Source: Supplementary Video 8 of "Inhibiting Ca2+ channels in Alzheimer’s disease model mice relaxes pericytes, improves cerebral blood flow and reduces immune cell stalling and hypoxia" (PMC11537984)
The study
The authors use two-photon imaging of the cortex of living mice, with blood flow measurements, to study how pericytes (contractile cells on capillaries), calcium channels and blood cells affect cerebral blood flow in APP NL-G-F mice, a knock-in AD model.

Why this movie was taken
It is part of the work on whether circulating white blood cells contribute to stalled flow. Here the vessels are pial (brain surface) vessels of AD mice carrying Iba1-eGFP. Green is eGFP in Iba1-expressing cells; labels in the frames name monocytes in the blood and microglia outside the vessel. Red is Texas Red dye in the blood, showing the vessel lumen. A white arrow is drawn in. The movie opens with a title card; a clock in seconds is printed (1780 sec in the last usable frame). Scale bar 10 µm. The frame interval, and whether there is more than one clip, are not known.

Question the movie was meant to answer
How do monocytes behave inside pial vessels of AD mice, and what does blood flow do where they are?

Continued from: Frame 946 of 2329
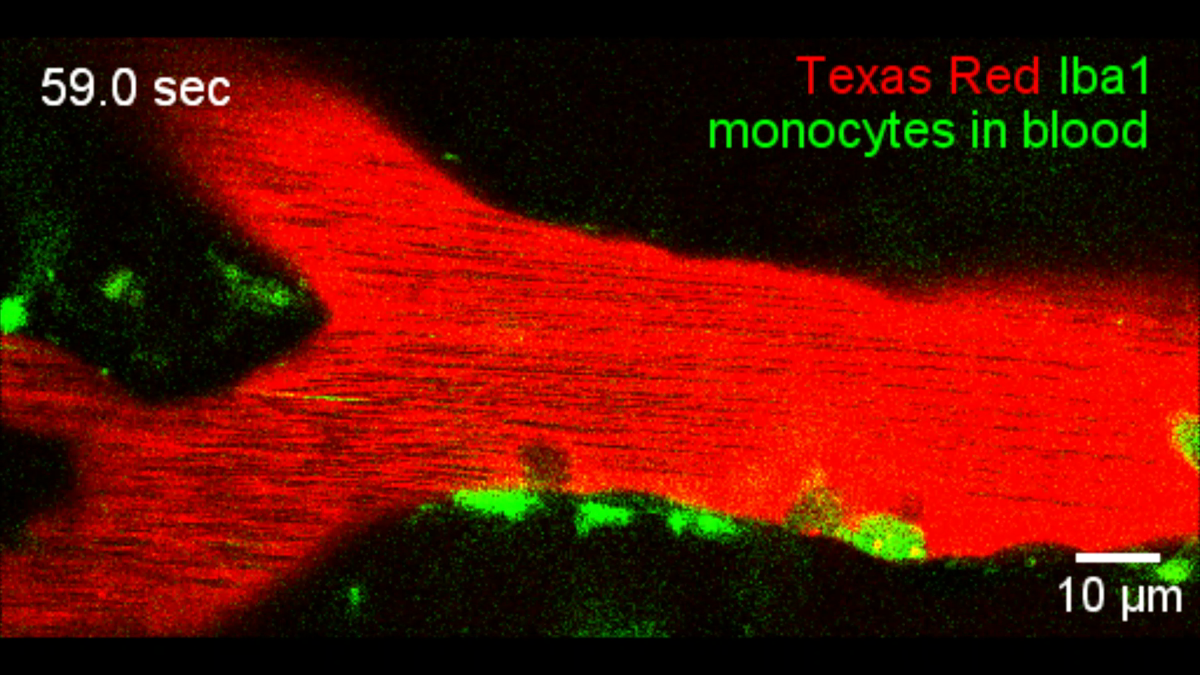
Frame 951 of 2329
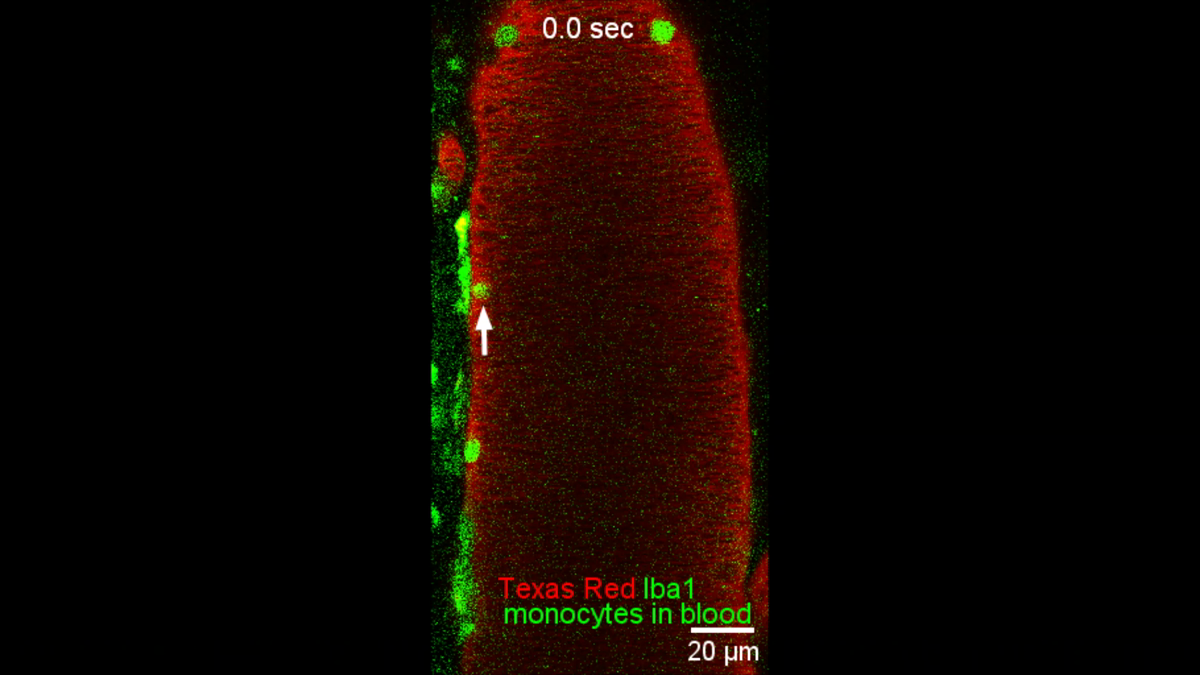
In the first vessel's last half second, the Iba1-negative leukocyte rolls about 6 µm farther downstream past the eGFP group, roughly 12 µm/s. It is the cell that had been held upstream, so firm adhesion here was reversible within seconds. The bulging eGFP cells stay anchored and red-cell streaks keep changing, so that clip ends without a stall.

The clock restarts on a different, much wider vessel, about 80 µm across, so these cells are not continuations. Round eGFP cells, probably monocytes, lie at both walls, including the small arrowed one; each spans about a tenth of the lumen or less, too little to block it. Texas Red is brightest at the margins, perhaps because red cells crowd the core and leave a plasma-rich rim, though light loss through blood would look similar. The fine cross-striations fit moving red cells, but one frame cannot confirm flow. The elongated eGFP cells just outside the lumen are probably perivascular macrophages.

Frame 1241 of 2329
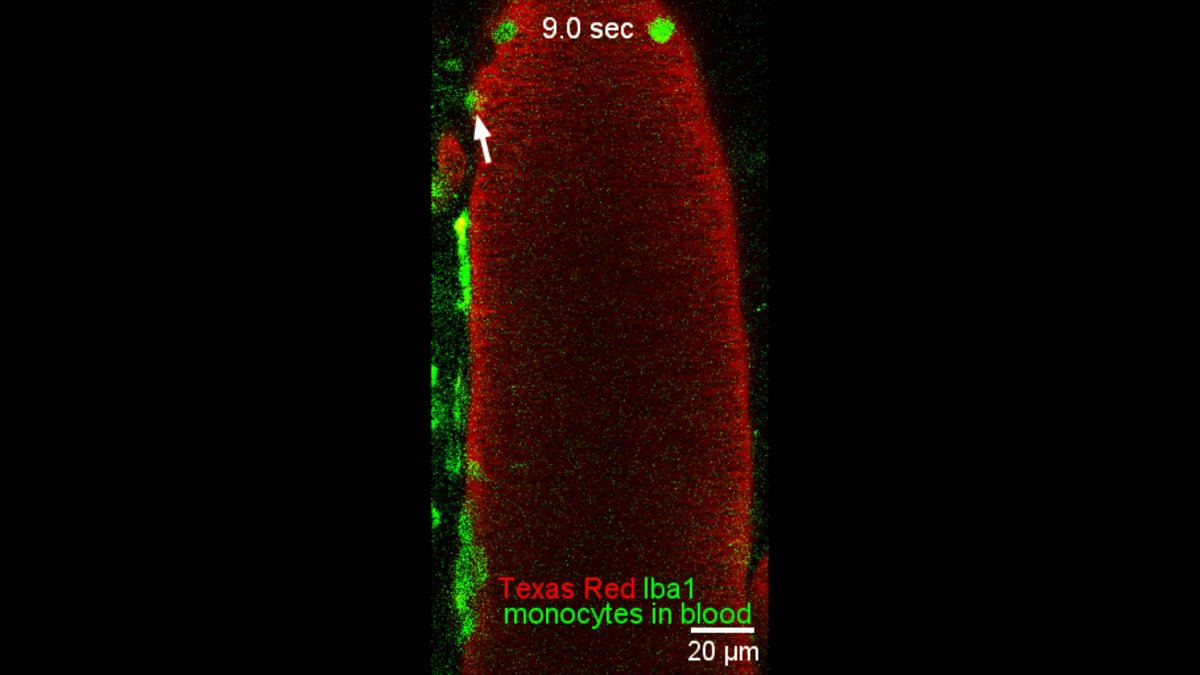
The endothelium of this wide vessel supports slow monocyte rolling while blood probably keeps moving. The arrowed eGFP cell travels about 60 µm along the wall in 9 s, roughly 7 µm/s on average. Its half-second steps are very uneven, from about 1 to 9 µm, so it nearly pauses and then jumps, as expected if tethers, probably selectin-based, repeatedly form and break under shear. On average it is slower than the rolling in the first vessel, so its bonds may be stronger or the local shear lower. Its fading near the end probably means it is leaving the focal plane along the curved wall.

The cell farther upstream rolls about 7 µm in the first half second and is no longer separable by 1.0 s, when it has probably reached or passed the arrowed cell. Others touch the walls for a single frame, one ahead of the arrowed cell at 4.5 s and a round one on the opposite wall at 5.5 s, so they are probably passing quickly. The two round cells at opposite walls downstream move under 1 µm, so firm holding coexists with rolling. Brief eGFP streaks at changing places suggest free cells in flow. Rolling supports a venule.

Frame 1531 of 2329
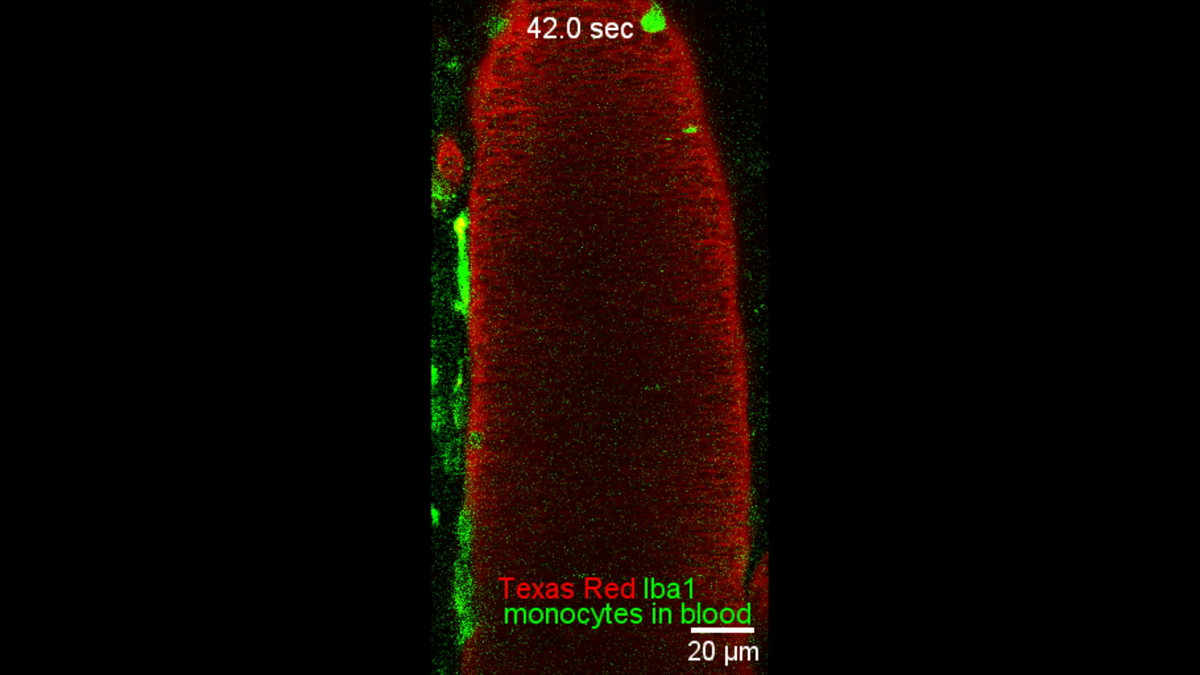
The endothelium of this wide vessel handles a steady traffic of rolling cells while holding one monocyte by stronger bonds. About ten eGFP cells, taking neighbouring half-second positions as one cell, roll downstream between 9 and 42 s. Most follow the wall beside the extravascular eGFP cells, as at 27.0–29.5, 32.5–35 and 36.5–38.5 s, averaging about 25–35 µm/s, as fast as in the first vessel and well above the arrowed cell, which is gone by 10.5 s. Several speed up as they go, so their tethers probably loosen along that wall or the shear rises. On the opposite wall one slows from nearly 50 to about 18 µm/s between 19.5 and 21.5 s before disappearing. An Iba1-negative leukocyte, a round gap in the dye, also rolls there at about 15 µm/s between 10 and 12 s, so rolling is not limited to monocytes.

The brighter of the two round held cells shifts about 4 µm downstream over 33 s and becomes more pointed. Tissue outside the lumen stays put, so this is not drift. Near 7 µm/min, it fits integrin-based crawling, although shear could be dragging it. The dimmer cell opposite becomes less distinct, probably by flattening or leaving focus.

Brief eGFP streaks in changing places fit cells carried in flow. The lumen keeps its width, and nothing suggests a stall.

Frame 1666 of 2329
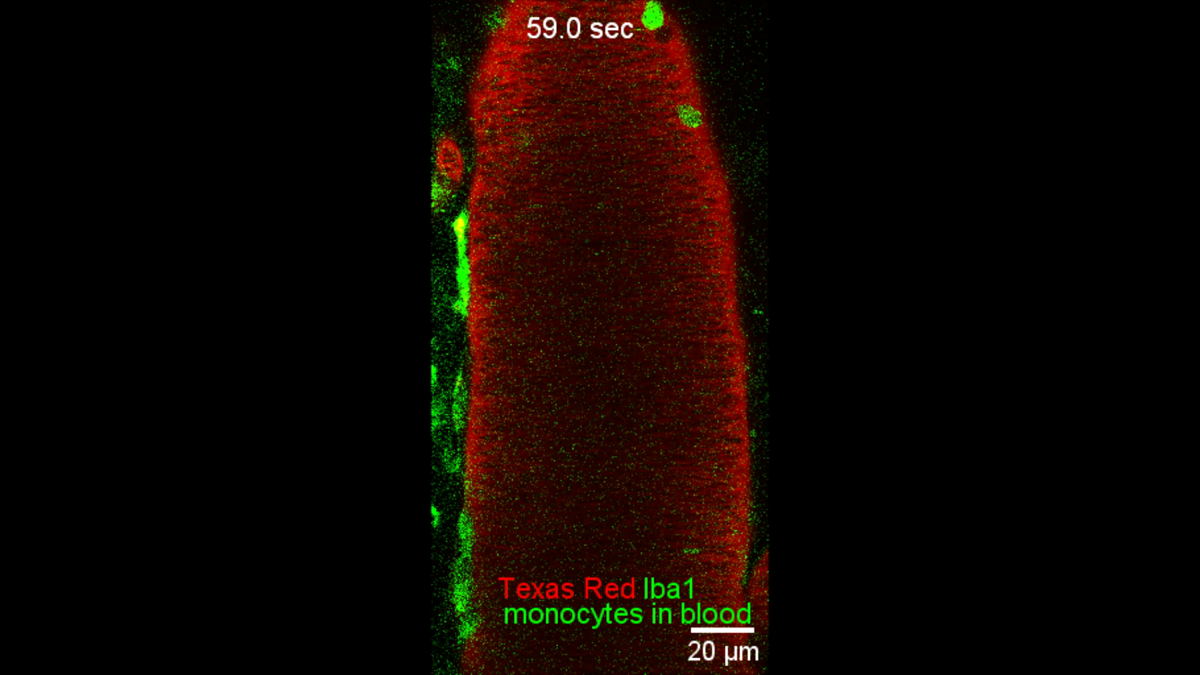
The endothelium keeps tethering and releasing monocytes, mostly in short trains along the wall beside the extravascular eGFP cells. One rolls about 68 µm there between 47.0 and 48.5 s and is gone by 49 s. Two more follow in file, at 49.5–51.5 and 50.5–52.5 s, and another at 56–57 s, averaging about 30–45 µm/s if neighbouring positions are one cell. The first three roll slowly at first and then faster, so the same stretch of wall seems to grip them and let them go; stronger adhesion there, perhaps signalled from the wall, or a local change in shear could both do this. On the opposite wall a round cell shows at 51.0 s and again, slightly upstream, at 59.0 s, each for a single frame so far, so these are probably different cells touching briefly.

The strongly held monocyte moves on by about 1 µm in 17 s. It now lies at the edge of the field, so its speed is uncertain, but it remains attached while many others pass.

Changing eGFP streaks suggest fast-moving labelled cells, and the lumen keeps its width. Repeated monocyte contact is therefore not visibly stalling this vessel, which leaves ample room around each cell.

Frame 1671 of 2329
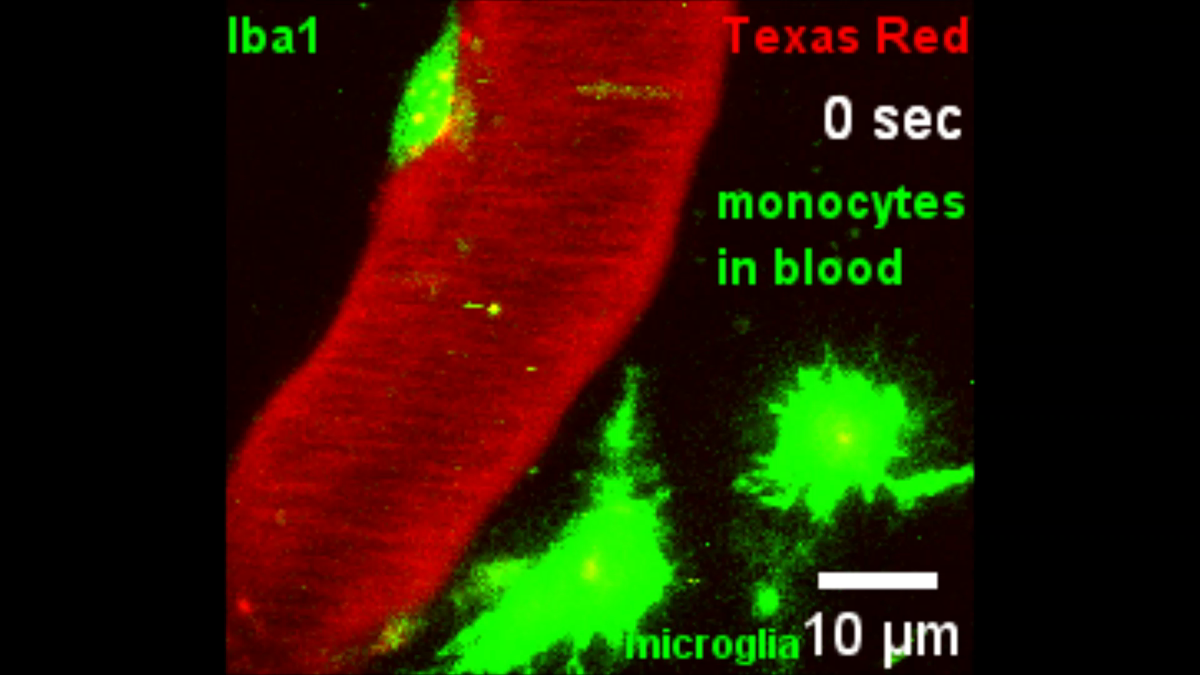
A round monocyte at the wall just upstream of the strongly held one is seen at 59.0 s and is gone by 59.5 s, so it probably touched the endothelium only briefly before being carried on or leaving focus. The held cell stays, so that clip ends without a visible stall.

A new clip then starts at 0 s on a narrower vessel, about 20 µm across. Blood is probably flowing here: fine striations fit moving red cells, and thin eGFP streaks across the lumen fit labelled cells carried past quickly, though one frame cannot confirm flow. An elongated eGFP cell, about 12 µm long, occupies the wall and seems to indent the dye edge, leaving most of the lumen open. It could be a spread, adherent monocyte or a perivascular macrophage; its bright puncta might be ingested material, which either could hold.

Beyond the wall, two labelled microglia carry short processes, one reaching toward the vessel. Their saturated signal probably exaggerates soma size and hides fine branches, so activation cannot be judged.

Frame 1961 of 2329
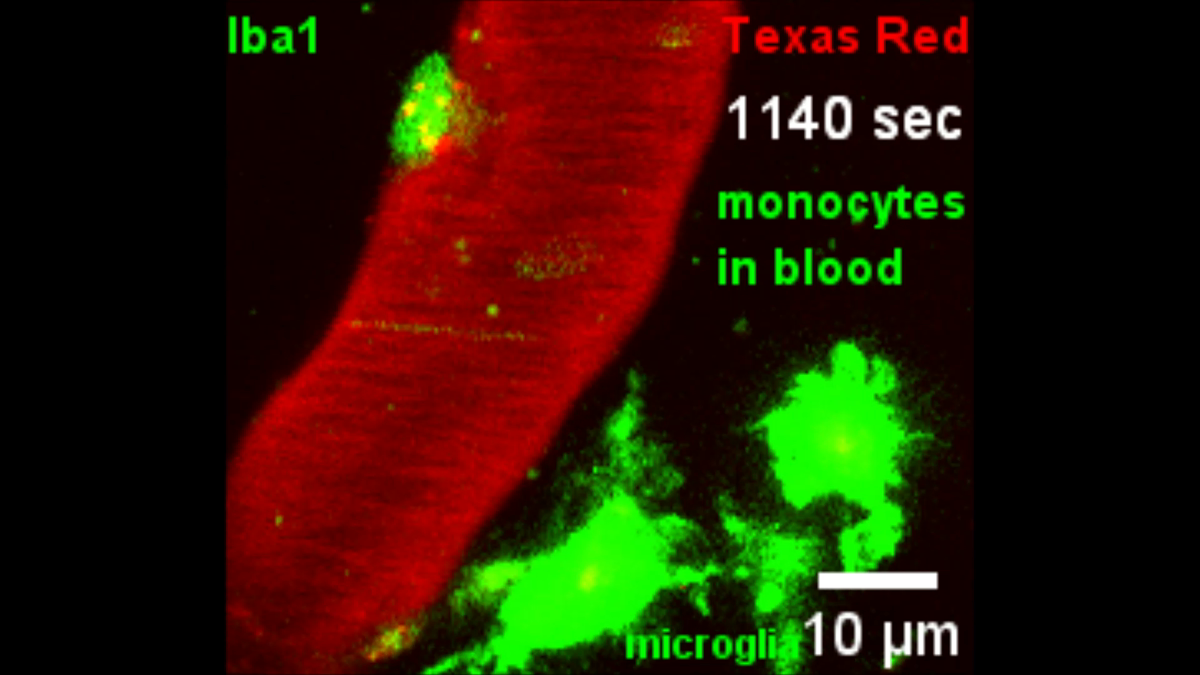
Blood keeps moving through this roughly 20 µm vessel while monocytes pass without lodging. Arrowed eGFP cells at 140, 380, 660, 880 (two) and 940 s are each absent from the next view, and streaked labelled cells appear at changing places, as expected for transit. The red-cell striations also change from view to view. Views are 20 s apart, so no speed can be given and a pause shorter than that could be missed. The stretched outlines of many passing cells are probably partly distorted by motion during scanning. The lumen keeps its width and shows no visible stall.

The wall cell stays put for 19 min, its upper end shortening until it is rounder, about 10 µm long. A monocyte crawling at typical speeds would have left, so a perivascular macrophage is now more likely, though firm adhesion is not excluded. A few fixed puncta over the lumen are probably wall-associated, not blood-borne.

The microglia keep their somata in place while remodelling processes. One retracts a sideward process by 180 s and later forms blunt lobes. The other extends a branch toward it, clearest from 600 s, while its vessel-directed process persists. This is probably surveillance; nothing links it to the passing monocytes.

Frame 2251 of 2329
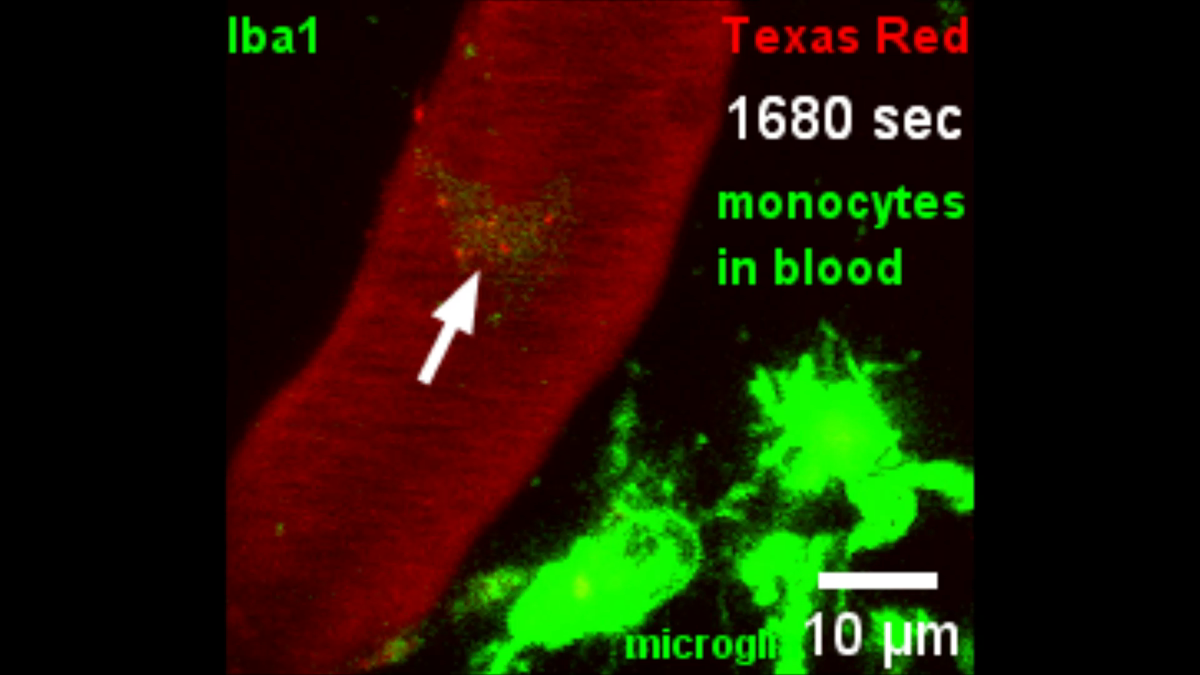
The wall cell leaves its long-held site and moves out over the vessel, while blood probably keeps moving past it. It is compact at the edge until 1360 s and puts out a rounded extension over the lumen by 1380 s. The extension grows as the body empties into it through a narrow neck, most of the body having followed by about 1520 s. Its centre moves about 9 µm diagonally in the 3 min from 1380 s, near 3 µm/min, a slow amoeboid crawl. It then shifts little to 1680 s as it spreads and dims, with a thin tail behind. Most bright puncta travel with it, so they are probably intracellular, though one stays at the old site. Long immobility was therefore weak evidence for a perivascular macrophage: an adherent monocyte starting to crawl fits equally well, since projection cannot separate the two faces of the wall.

On the opposite wall an Iba1-negative cell, probably a leukocyte seen as a round gap in the dye about 5 µm across, creeps about 22 µm along the vessel between 1260 and 1440 s, near 7 µm/min, and is gone by 1460 s. At that pace it is crawling, not rolling.

Other arrowed cells pass, at 1200 s and at 1420–1440 s near one spot. Striations keep changing and lumen width holds: no visible stall. The microglia keep their somata in place while repeatedly forming looped or blunt processes, probably sampling their surroundings.

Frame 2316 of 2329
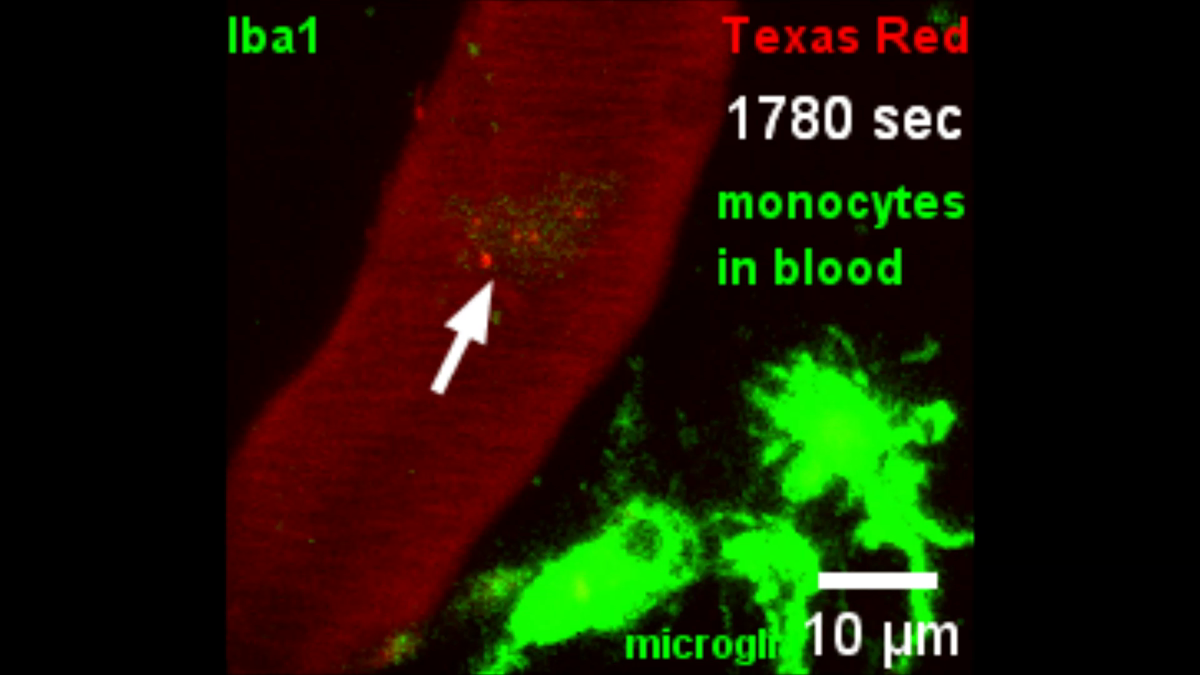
The monocyte-like wall cell keeps crawling across the vessel, in a cycle of rear retraction and front extension, while blood probably keeps flowing. Its tail at the old site is withdrawn by 1700 s, leaving it compact through 1740 s; by 1760 s it extends toward the opposite wall. Its body has shifted about 3 µm in 100 s, near 2 µm/min, carrying bright puncta with it. Moving across rather than along the vessel favours active crawling over dragging by flow, but a perivascular cell on the wall's outer face remains possible.

A second arrowed monocyte touches the far wall only at 1740 s, as expected for transit. Fine striations and lumen width persist, so these clips of wide vessels end without a visible stall, which does not exclude plugging in capillaries.

The microglia fork, cup and retract processes within 20 s steps. Neighbouring processes appear to meet around 1720–1740 s and separate by 1780 s, probably as part of surveillance, with no directed response to the crawling cell.

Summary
The endothelium of these pial vessels captures, holds and releases leukocytes while blood streams past. In the first vessel (clip 1, 0–59.5 s), about 30 µm wide and probably a venule, eGFP cells bulged from the wall and stayed there. Other monocytes rolled past at roughly 25–30 µm/s on average. An Iba1-negative leukocyte crept for 47 s, was touched by a passing Iba1-negative cell, then loosened and was rolling at about 10 µm/s from 56 s. In the second vessel (clip 2, 0–59.5 s), about 80 µm wide, one arrowed monocyte rolled at about 7 µm/s over the first 9 s, many others at about 25–45 µm/s, and one held cell crept at about 7 µm/min. This range probably reflects weak selectin tethers and stronger integrin bonds, as known from other vascular beds.

In the third vessel (clip 3, 0–1780 s), about 20 µm wide, monocytes passed without lodging. A wall cell stayed put until 1360 s, then moved out over the lumen at about 3 µm/min and was still crawling at 1780 s. An Iba1-negative cell crept along the opposite wall from 1260 to 1440 s. Nearby microglia remodelled their processes with somata fixed. Lumen widths held throughout.

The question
Monocytes roll, adhere, crawl and are carried along inside these vessels, and blood appears to keep flowing where they are. Red-cell streaks that never repeat past held cells show this best in clip 1 (frames 501–946); in a blocked capillary in a companion movie of the same study the pattern stays largely fixed. Rolling and creeping are clear in clip 2 (frames 951–1666), and transit and crawling in clip 3 (frames 1671–2316), where views 20 s apart could miss a brief stall.

The movie answers the question partly. Behaviour is clear, but red-cell velocity cannot be measured, so slight slowing could be missed. No stall appeared in any of the three clips, despite the title. Each cell leaves room in these vessels, so capillary plugging remains untested here. Without healthy controls nothing can be attributed to AD: some rolling in pial venules was also seen in sham-operated mice (PMC8818753).

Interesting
1. Iba1-negative leukocytes took part in all three vessels: held and then released in clip 1 (0–59.5 s), rolling in clip 2 (10–12 s), probably crawling in clip 3 (1260–1440 s). In clip 1 the release began while another such cell was touching the held one, so a nudge is possible but unproven. I am confident of the movements, not of identity; neutrophils are likely. In vivo anti-Ly6G labelling would identify them, blocking P-selectin or integrins would test attachment, and more encounters would test the nudge.

2. The wall cell began to crawl after about 23 min of immobility, carrying puncta, some visible in the Texas Red channel (clip 3, 1380–1780 s). It could be a patrolling monocyte or a perivascular macrophage; patrolling monocytes elsewhere typically crawl at around 10 µm/min (PMC8485030), faster than this cell. The puncta could be ingested dye, amyloid or autofluorescence. Movement is clear; identity and contents are not. Fast z-stacks, CD206 labelling, an amyloid dye and imaging without Texas Red would help.

3. Several monocytes in clip 2 rolled slowly and then sped up along the wall lined by extravascular eGFP cells (21–22.5, 47–48.5 and 49.5–52.5 s). Those cells might make the endothelium stickier there, or shear or focus might change along the wall. Confidence is moderate for the pattern, low for the cause; mapping selectins and local velocity there would test it.

4. A microglial cell beside the vessel repeatedly formed loops or cups, one still present at 1780 s. These could be phagocytic or macropinocytic sampling, but overlapping processes in projection could mimic them. Confidence is low; less saturated z-stacks with amyloid labelling and a fluorescent tracer in the tissue would test uptake.

